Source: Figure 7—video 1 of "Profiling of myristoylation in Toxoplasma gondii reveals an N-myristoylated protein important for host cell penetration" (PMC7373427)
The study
The authors catalogue Toxoplasma proteins that carry the lipid myristate, then focus on one of them, the microneme protein MIC7. They delete it with a rapamycin-inducible knock-out, put back normal or non-myristoylatable copies, and test how the parasites behave with host cells.

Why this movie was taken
It belongs to a set of live recordings comparing parasite lines. Here the tachyzoite is the MIC7-HA line without rapamycin, so it still makes HA-tagged MIC7 and serves as the control. The host is a human U2OS cell stably expressing GFP-GPI, a plasma membrane reporter; the parasite itself carries no stated fluorescent marker. Left panel: bright-field. Right panel: GFP-GPI, shown in grey. Time-lapse on a spinning-disk confocal microscope with controlled temperature and CO2. The printed clock (minutes:seconds) runs from 00:00 to 03:05; many frames in the file are repeats. Scale bar 5 µm.

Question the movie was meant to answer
How do a MIC7-expressing tachyzoite and the host plasma membrane behave when they meet, and on what time scale?

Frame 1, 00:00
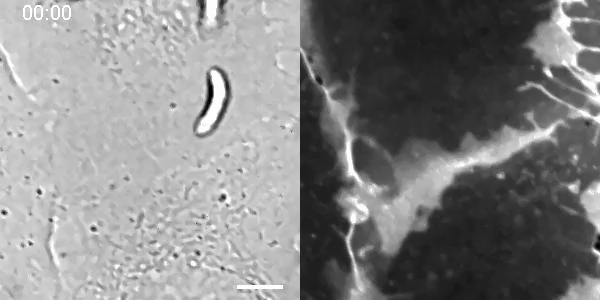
Two cells are about to meet here: a Toxoplasma tachyzoite, an obligate intracellular parasite, and a human U2OS cell whose outer membrane leaflet carries GFP-GPI. In earlier work, tachyzoites glide on an actin-myosin motor and secrete adhesins from apical micronemes. Rhoptry proteins then build a moving junction, through which the parasite pushes into a vacuole made largely from host plasma membrane, typically within tens of seconds. MIC7 is a microneme protein that carries myristate. This line still makes it, so the recording sets the normal course and timing of contact, against which parasites lacking MIC7 or its lipid can be judged.

At the start the tachyzoite appears to be extracellular: it is a smooth, unconstricted crescent about 7 µm long, and GFP-GPI neither outlines it nor gathers at either pole. A second parasite is partly in view beside it. The crescent lies over dim, even host membrane, with one end near a brighter strip that is probably overlapping lamellae of neighbouring cells, since organelle-rich cytoplasm lies on both sides. Thin GFP-GPI-rich fibres and ruffled edges mark the host margins and need no parasite to explain them. Which parasite end is apical cannot yet be told.

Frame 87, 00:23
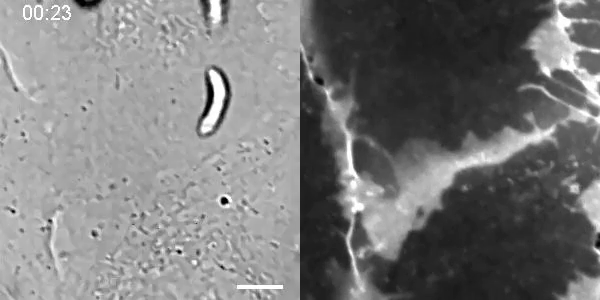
The tachyzoite has not begun to invade. Over 23 seconds it stays in place as a full-length crescent with no constriction, and GFP-GPI neither gathers at either end nor wraps around it, so there is no sign of a moving junction or forming vacuole. One end swings less than half a micrometre while the other holds still. This could be slight body flexing on an adhesion, but it is too small to count as gliding or to identify the apical end. The parasite may be attached and waiting for a trigger to move, which these frames cannot test.

The host is the more active partner. About 15 µm from the parasite, a GFP-GPI-bright lamella advances roughly 1–2 µm toward a neighbouring margin, and a membrane loop there condenses into a compact bright knot, probably a ruffle folding up. Actin-driven edge remodelling would explain both, and their distance from the parasite argues against a response to it. This gives a baseline for host membrane activity.

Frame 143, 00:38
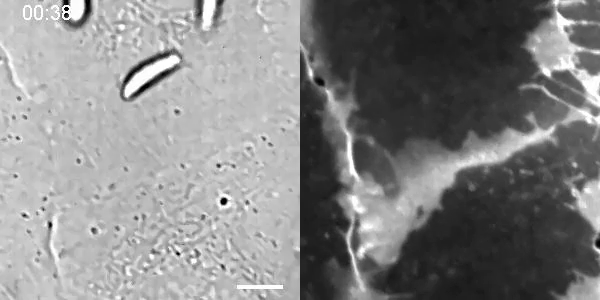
The tachyzoite has switched on its motility. Between about 00:27 and 00:33 it slides about 9 µm along an arc, averaging about 1.6 µm/s and peaking near 2.7 µm/s around 00:29–00:31. It turns by roughly 130° with its body following its own curve and its convex side outward. This matches circular gliding in earlier work (PMC3906025), where apically secreted adhesins are driven rearward by actin-myosin. Tachyzoites glide apical end first, so the leading end is probably apical, and the end that lay near the bright host strip is basal. Directed travel along the body axis argues against passive drift.

From 00:33 gliding nearly stops, with only about 1 µm of further movement. The pause probably becomes attachment: by about 00:38 a faint spot of GFP-GPI gathers exactly at the leading tip, where host membrane had been even. In other work, a burst of a few micrometres per second and a brief slowdown, when rhoptry neck proteins enter the host membrane, precede entry (PMC4316648). The body is still unconstricted, so entry proper is not yet visible. Another parasite also edges into view.

The distant host ruffle spreads into several short ridges, continuing its edge remodelling.

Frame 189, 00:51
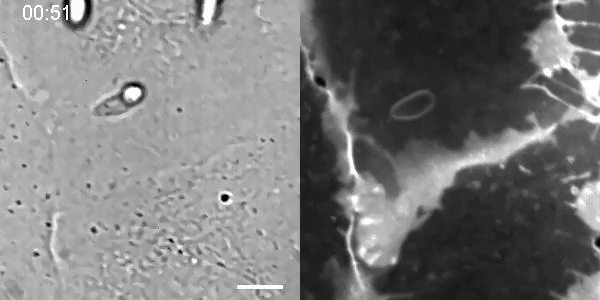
The tachyzoite is invading, so the pause after gliding was probably apical attachment. The GFP-GPI spot at the tip that led the glide brightens and by 00:40 opens into a ring just over 1 µm wide, the host membrane starting to cup the apical end. The refractile body foreshortens while the ring stays nearly round to about 00:44, so the parasite probably tilts onto its tip and enters steeply. By 00:44 a narrow neck separates a small inner part from the refractile outside body, as expected of a moving junction. The membrane outline then lengthens at about 0.5 µm/s to roughly 5 µm by 00:51, while the outside part shrinks to a rounded knob of about 2 µm. Some of that lengthening may be the body levelling into the imaged plane, so it is an upper estimate of entry speed; other work gives an average near 0.24 µm/s (PMC4316648).

The entering part loses its refractile edge as host cytoplasm replaces medium around it. The reporter outlining it indicates that host plasma membrane folds in as the nascent vacuole and that GFP-GPI is admitted, as known for GPI-anchored proteins in other work. No ruffles rise around the parasite in this plane, which favours entry driven by the parasite's actin-myosin motor over host engulfment. Entry is still incomplete.

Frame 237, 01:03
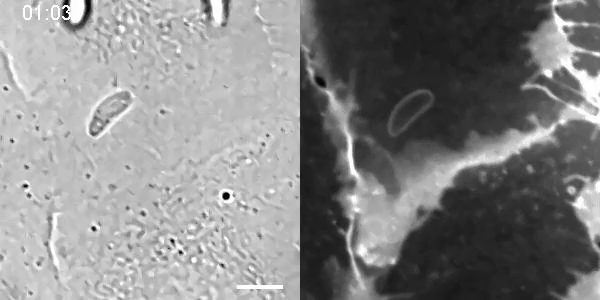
The tachyzoite completes its entry. Its outside knob stays about 2 µm wide through 00:52, shrinks to about 1 µm by 00:54, is a speck at 00:56 and is gone by 00:59. Entry has therefore taken roughly 18–21 s from the first gathering of host membrane at the tip, within the tens of seconds known from other work.

As the tail goes in, the parasite abruptly changes shape: between 00:53 and 00:55 the straight oval body bends back into a crescent and its apical end swings by most of a micrometre. In other work, body curvature changes twice during penetration, and the second change ends entry and probably helps the vacuole separate (PMC4316648); elastic recoil of the stiff cytoskeleton after the squeeze would also fit. From 00:51 to 01:03 the GFP-GPI outline lengthens from about 5 to 6.5 µm and turns about 20°, while the basal end stays near the entry site. This fits a junction anchored to the host cortex, with the parasite's motor probably pulling the body through it.

From 00:59 the parasite rests in a snug GFP-GPI-positive vacuole. The outline looked closed even while the tail was outside, because the knob lay above and over its basal end, so this one plane cannot show whether the vacuole has pinched off. Host ridges far away flatten, again without evident connection to entry.

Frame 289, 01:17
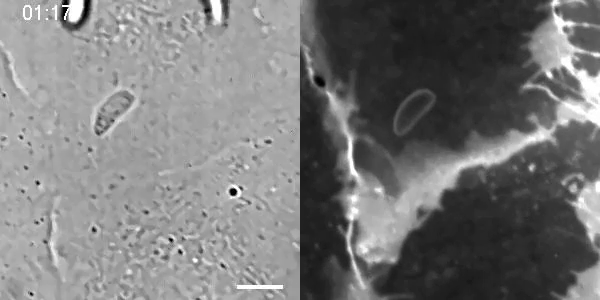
The tachyzoite has stopped driving itself forward and now rests inside its vacuole. From about 01:06 its apical end, the pole deep in the host cell, creeps about 0.6 µm sideways, while its basal end stays within about 0.2 µm of its place near the entry site. The body therefore pivots by only about 5° around its basal end, and the GFP-GPI outline turns with it as one unit. At about 0.05 µm/s this is roughly ten times slower than entry and is not along the body axis, so it is not a renewed advance. It could be relaxation after the squeeze through the junction, with the basal end still held at the host cortex, or passive pushing by host cytoplasm. In other work a change in body curvature ends entry and probably helps the vacuole separate (PMC4316648), but this slow pivot is too slight to show that here.

The vacuole membrane stays snug, with its GFP-GPI outline about as bright as before and no visible gap or swelling. Host-derived membrane therefore persists around the parasite, with no sign yet of reporter loss. The nearby host surface raises no ruffle. The distant ridges change little, which again suggests that entry left host edge activity largely undisturbed.

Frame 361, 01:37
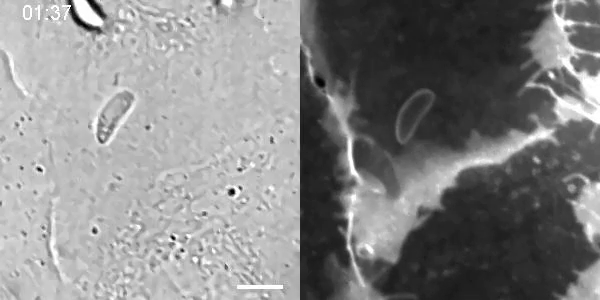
The vacuole and its tachyzoite keep resettling slowly, with no further directed advance. From about 01:21 one pole drifts by roughly 1 µm while the other holds, so the pair pivots about 10°. The GFP-GPI outline follows as it lengthens from about 5.8 to 6.5 µm and regains a crescent form. At about 0.05 µm/s, this fits cytoskeletal recoil after the junction squeeze, or slow tilting or rolling as host attachments loosen. One optical plane cannot separate true lengthening from tilt, nor show a sealing twist.

The vacuole membrane remains snug and continuous, with no clear loss of GFP-GPI, so host-derived lipid and anchored reporter persist about 40 s after entry. Rest here is specific to the internalised parasite: of two extracellular, refractile neighbours partly in view, one swings abruptly around 01:27–01:30 and the other leaves the field, probably by flexing or gliding. Neither gains a GFP-GPI outline. The host edges remodel only slightly.

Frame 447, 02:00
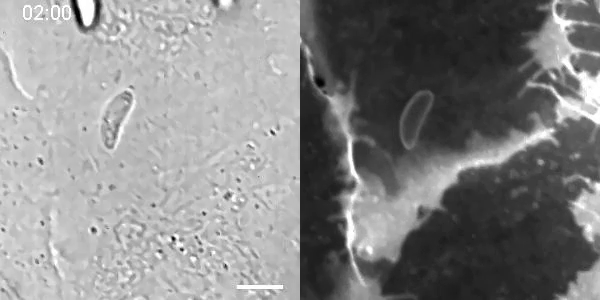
The internalised tachyzoite finishes another small resettling and then rests. Between about 01:40 and 01:52 the pole nearer the overlapping host lamellae drifts 0.8–0.9 µm while the opposite pole nearly holds, turning the parasite and its vacuole together by roughly 10°. The pair then stays almost still to 02:00. A pivot at about 0.07 µm/s with no forward travel probably reflects remaining tethers or cytoplasmic forces acting on the vacuole, rather than renewed gliding, though slow parasite flexing is possible.

The vacuole membrane keeps its snug, continuous GFP-GPI outline, about 6.3 µm long and without clear dimming, so host-derived membrane persists a minute after entry. This does not show whether it has separated from the surface.

About 6 µm away, a GFP-GPI-rich ridge in the host overlap flattens between 01:44 and 01:49, probably a fold relaxing. An extracellular neighbour swings more upright by 01:49 but gains no GFP-GPI outline, so it shows no sign of invading.

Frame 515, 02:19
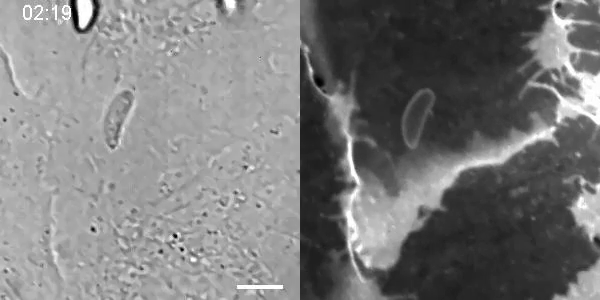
The internalised tachyzoite is now almost still, and the resettling of its vacuole has nearly ended: the apical pole, nearer the host overlap, shifts only about 0.3 µm in 19 s, with no forward travel. A small GFP-GPI-positive body now works along the vacuole's side. It appears at about 02:06 as a bright point on the shoulder near the basal pole, projects as a spur by 02:08, slides about 1 µm along the flank toward the apical pole by 02:13, and stays near mid-flank to 02:19. A fixed membrane tether left at the entry site would not be expected to travel this way. A host vesicle moving along the vacuole fits better, though a mobile fold or tubule of the vacuole membrane is possible in one plane, and nothing shows fusion. Elsewhere the outline stays snug and continuous, so host-derived membrane and its anchored reporter persist about 80 s after entry.

The host continues its own edge remodelling. About 12–15 µm from the vacuole, the bright knots in the overlap spread toward the neighbouring margin while the lamella's edge advances about 1 µm, probably by actin-driven protrusion. The extracellular neighbours still gain no GFP-GPI outline.

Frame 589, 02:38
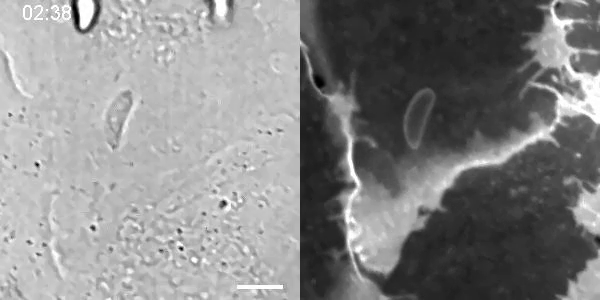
The vacuole and its tachyzoite have nearly come to rest: across 19 s the apical pole shifts by only about 0.3 µm, a pivot of about 2° around a still basal pole, and the outline keeps its length. The slow resettling after entry has therefore almost run its course, probably because the forces left by the squeeze, or by remaining host attachments, have balanced out.

The GFP-GPI-positive spur leaves the vacuole's side abruptly, between 02:19 and 02:20. In the next two seconds a similar spot lies free beside the apical half, then beside the overlap, about 2–3 µm further on each time. If this is the same body, it runs at roughly 2 µm/s, a speed that suits a host vesicle on a cytoskeletal track better than a retracting tether; its identity cannot be proved from frames a second apart. From about 02:23 another dim round spot sits about 1.5 µm off the flank without joining it. None of this shows whether the vacuole has sealed. The outline stays snug, without clear dimming, about 100 s after entry.

Host granules keep shifting around the organelle-rich region, so the cell still moves its contents, while its overlap edges change little. One extracellular neighbour edges about 1 µm further into view, still without a GFP-GPI outline.

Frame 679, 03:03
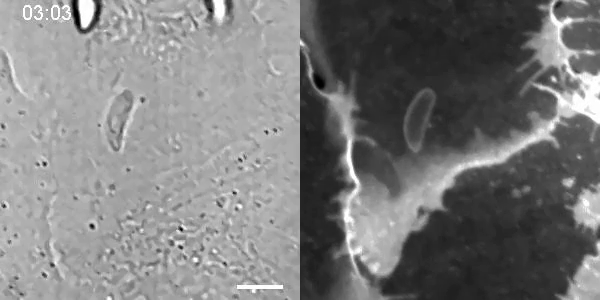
The tachyzoite remains at rest inside its vacuole, now about two minutes after entry. Over 25 s the pair slips only about 0.2–0.3 µm, without a clear pivot or forward travel. GFP-GPI still traces a snug outline without clear dimming, so host-derived membrane persists.

Small GFP-GPI-positive bodies keep visiting the vacuole. One touches its apical pole at about 02:52–02:54 and is gone within a few seconds. From about 02:59 another sits as a spur near the middle of the same flank that carried the earlier one, and it is still there at 03:03. Such repeated, brief contacts favour host vesicles passing along the vacuole over a single retracting tether, but nothing shows that they fuse, and sealing remains unresolved. Dark host granules also come close to the vacuole without evident docking.

The host membrane changes more, farther away. Between about 02:43 and 02:55 a GFP-GPI-positive loop beside a neighbouring lamella, about 17 µm from the vacuole, condenses into an isolated patch about 1 µm wide, while the nearby lamella edge withdraws by roughly 1 µm. A second, paired patch sharpens farther inside, about 13 µm from the vacuole. Folded membrane left by retraction, or endocytic compartments carrying GFP-GPI, would both fit. Their distance again argues against a response to the parasite. The extracellular neighbours barely move and gain no GFP-GPI outline.

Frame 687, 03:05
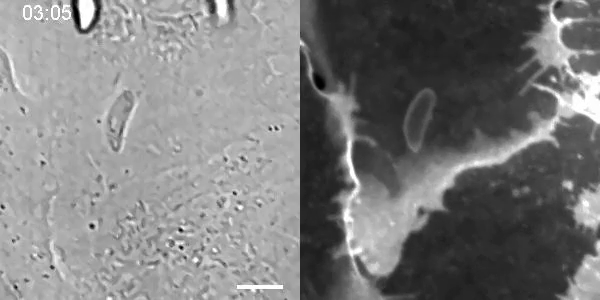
The tachyzoite stays at rest in its vacuole for these last two seconds, without measurable travel or pivot, and GFP-GPI still traces a snug outline. The small GFP-GPI-positive spur on its flank flattens to a slight thickening by 03:05, another brief contact. Host cytoplasm keeps moving around it. A dark granule beside the basal pole, the one farther from the host overlap, fades within a second or two, so it probably moved off or out of focus rather than docking, while another on the opposite flank stays close. A thin thread a few micrometres from the apical pole becomes longer in view, perhaps a mitochondrion shifting into focus.

Over the whole recording, this MIC7-expressing parasite glides for about 6 s, pauses for about 5 s, enters in roughly 18–21 s, resettles for about a minute and then nearly rests, while its host raises no local ruffle. Host-derived membrane encloses it to the end, although sealing remains unproven. One control parasite gives a reference course; what MIC7 contributes requires the mutant recordings.

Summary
A Toxoplasma tachyzoite glides and invades using its own actin-myosin motor, known from other work, while the host supplies membrane for the vacuole. Here the parasite stays almost still until about 00:27, then glides about 9 µm along an arc by 00:33, averaging 1.6 µm/s and peaking near 2.7 µm/s. It nearly stops, and by about 00:38 host GFP-GPI gathers as a faint spot at the tip that led the glide, opening into a ring by 00:40. The body narrows by 00:44, as expected at a moving junction, and the outline lengthens at about 0.5 µm/s. As the tail enters, at 00:53–00:55, the body snaps back into a crescent. The last outside part is a speck at 00:56 and gone by 00:59. Host plasma membrane has evidently folded in around the parasite, carrying GFP-GPI with it.

The enclosed parasite makes no further directed advance. It and its vacuole pivot slowly until about 01:52, then nearly rest to 03:05, turning only about 5° more, in a snug GFP-GPI-positive outline. Distant host edges keep remodelling, without evident connection to entry.

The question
The movie answers clearly for this one encounter, and only partly for the line. After 27 s without travel, the MIC7-expressing tachyzoite glides for about 6 s, pauses for about 5 s before host membrane gathers at its tip, and enters in 18–21 s. Burst, slowdown and entry is also the usual order in other work (PMC4316648). The host membrane wraps it closely, raises no visible local ruffle, and still outlines it about two minutes after entry. The 00:00 frame shows the parasite outside without an outline, 00:51 shows it partly inside, and 01:37, 02:19 and 03:05 show it enclosed. Frames at 00:38–00:59 time the entry. One optical plane cannot show sealing or the moment of host separation. One control cannot give variability or MIC7's contribution.

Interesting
1. The vacuole swings about its basal pole. From 00:51 to 03:05 the apical pole turns by roughly 50°, while the basal pole stays within about 1 µm of the entry site. The fastest part, about 8° in a second, comes as the tail goes in. A remaining membrane or cortical tether could act as a hinge. I am fairly sure of the swing, unsure of the tether. Volumetric imaging with a junction marker such as RON2, plus laser cutting at the basal pole, would test it.

2. Small GFP-GPI-positive bodies touch the vacuole briefly. One appears near the basal shoulder at 02:06, slides about 1 µm along the flank and leaves by 02:20; others contact the apical pole at 02:52–02:54 and mid-flank from 02:59. Passing host vesicles fit best, but mobile folds of the vacuole membrane remain possible. Confidence is moderate for the movement and low for identity. Fast volumes with an endosome marker, and an extracellular membrane-impermeant quencher, could separate host vesicles from membrane still open to the medium.

3. GFP-GPI persists on the vacuole without dimming: outline brightness above its surroundings at three minutes matches that just after entry, to within about 15%. The parasite may not remove this reporter quickly. Confidence is moderate over two minutes, in one plane. Longer recordings, bleaching controls and photobleaching of the host surface would separate retention from resupply.

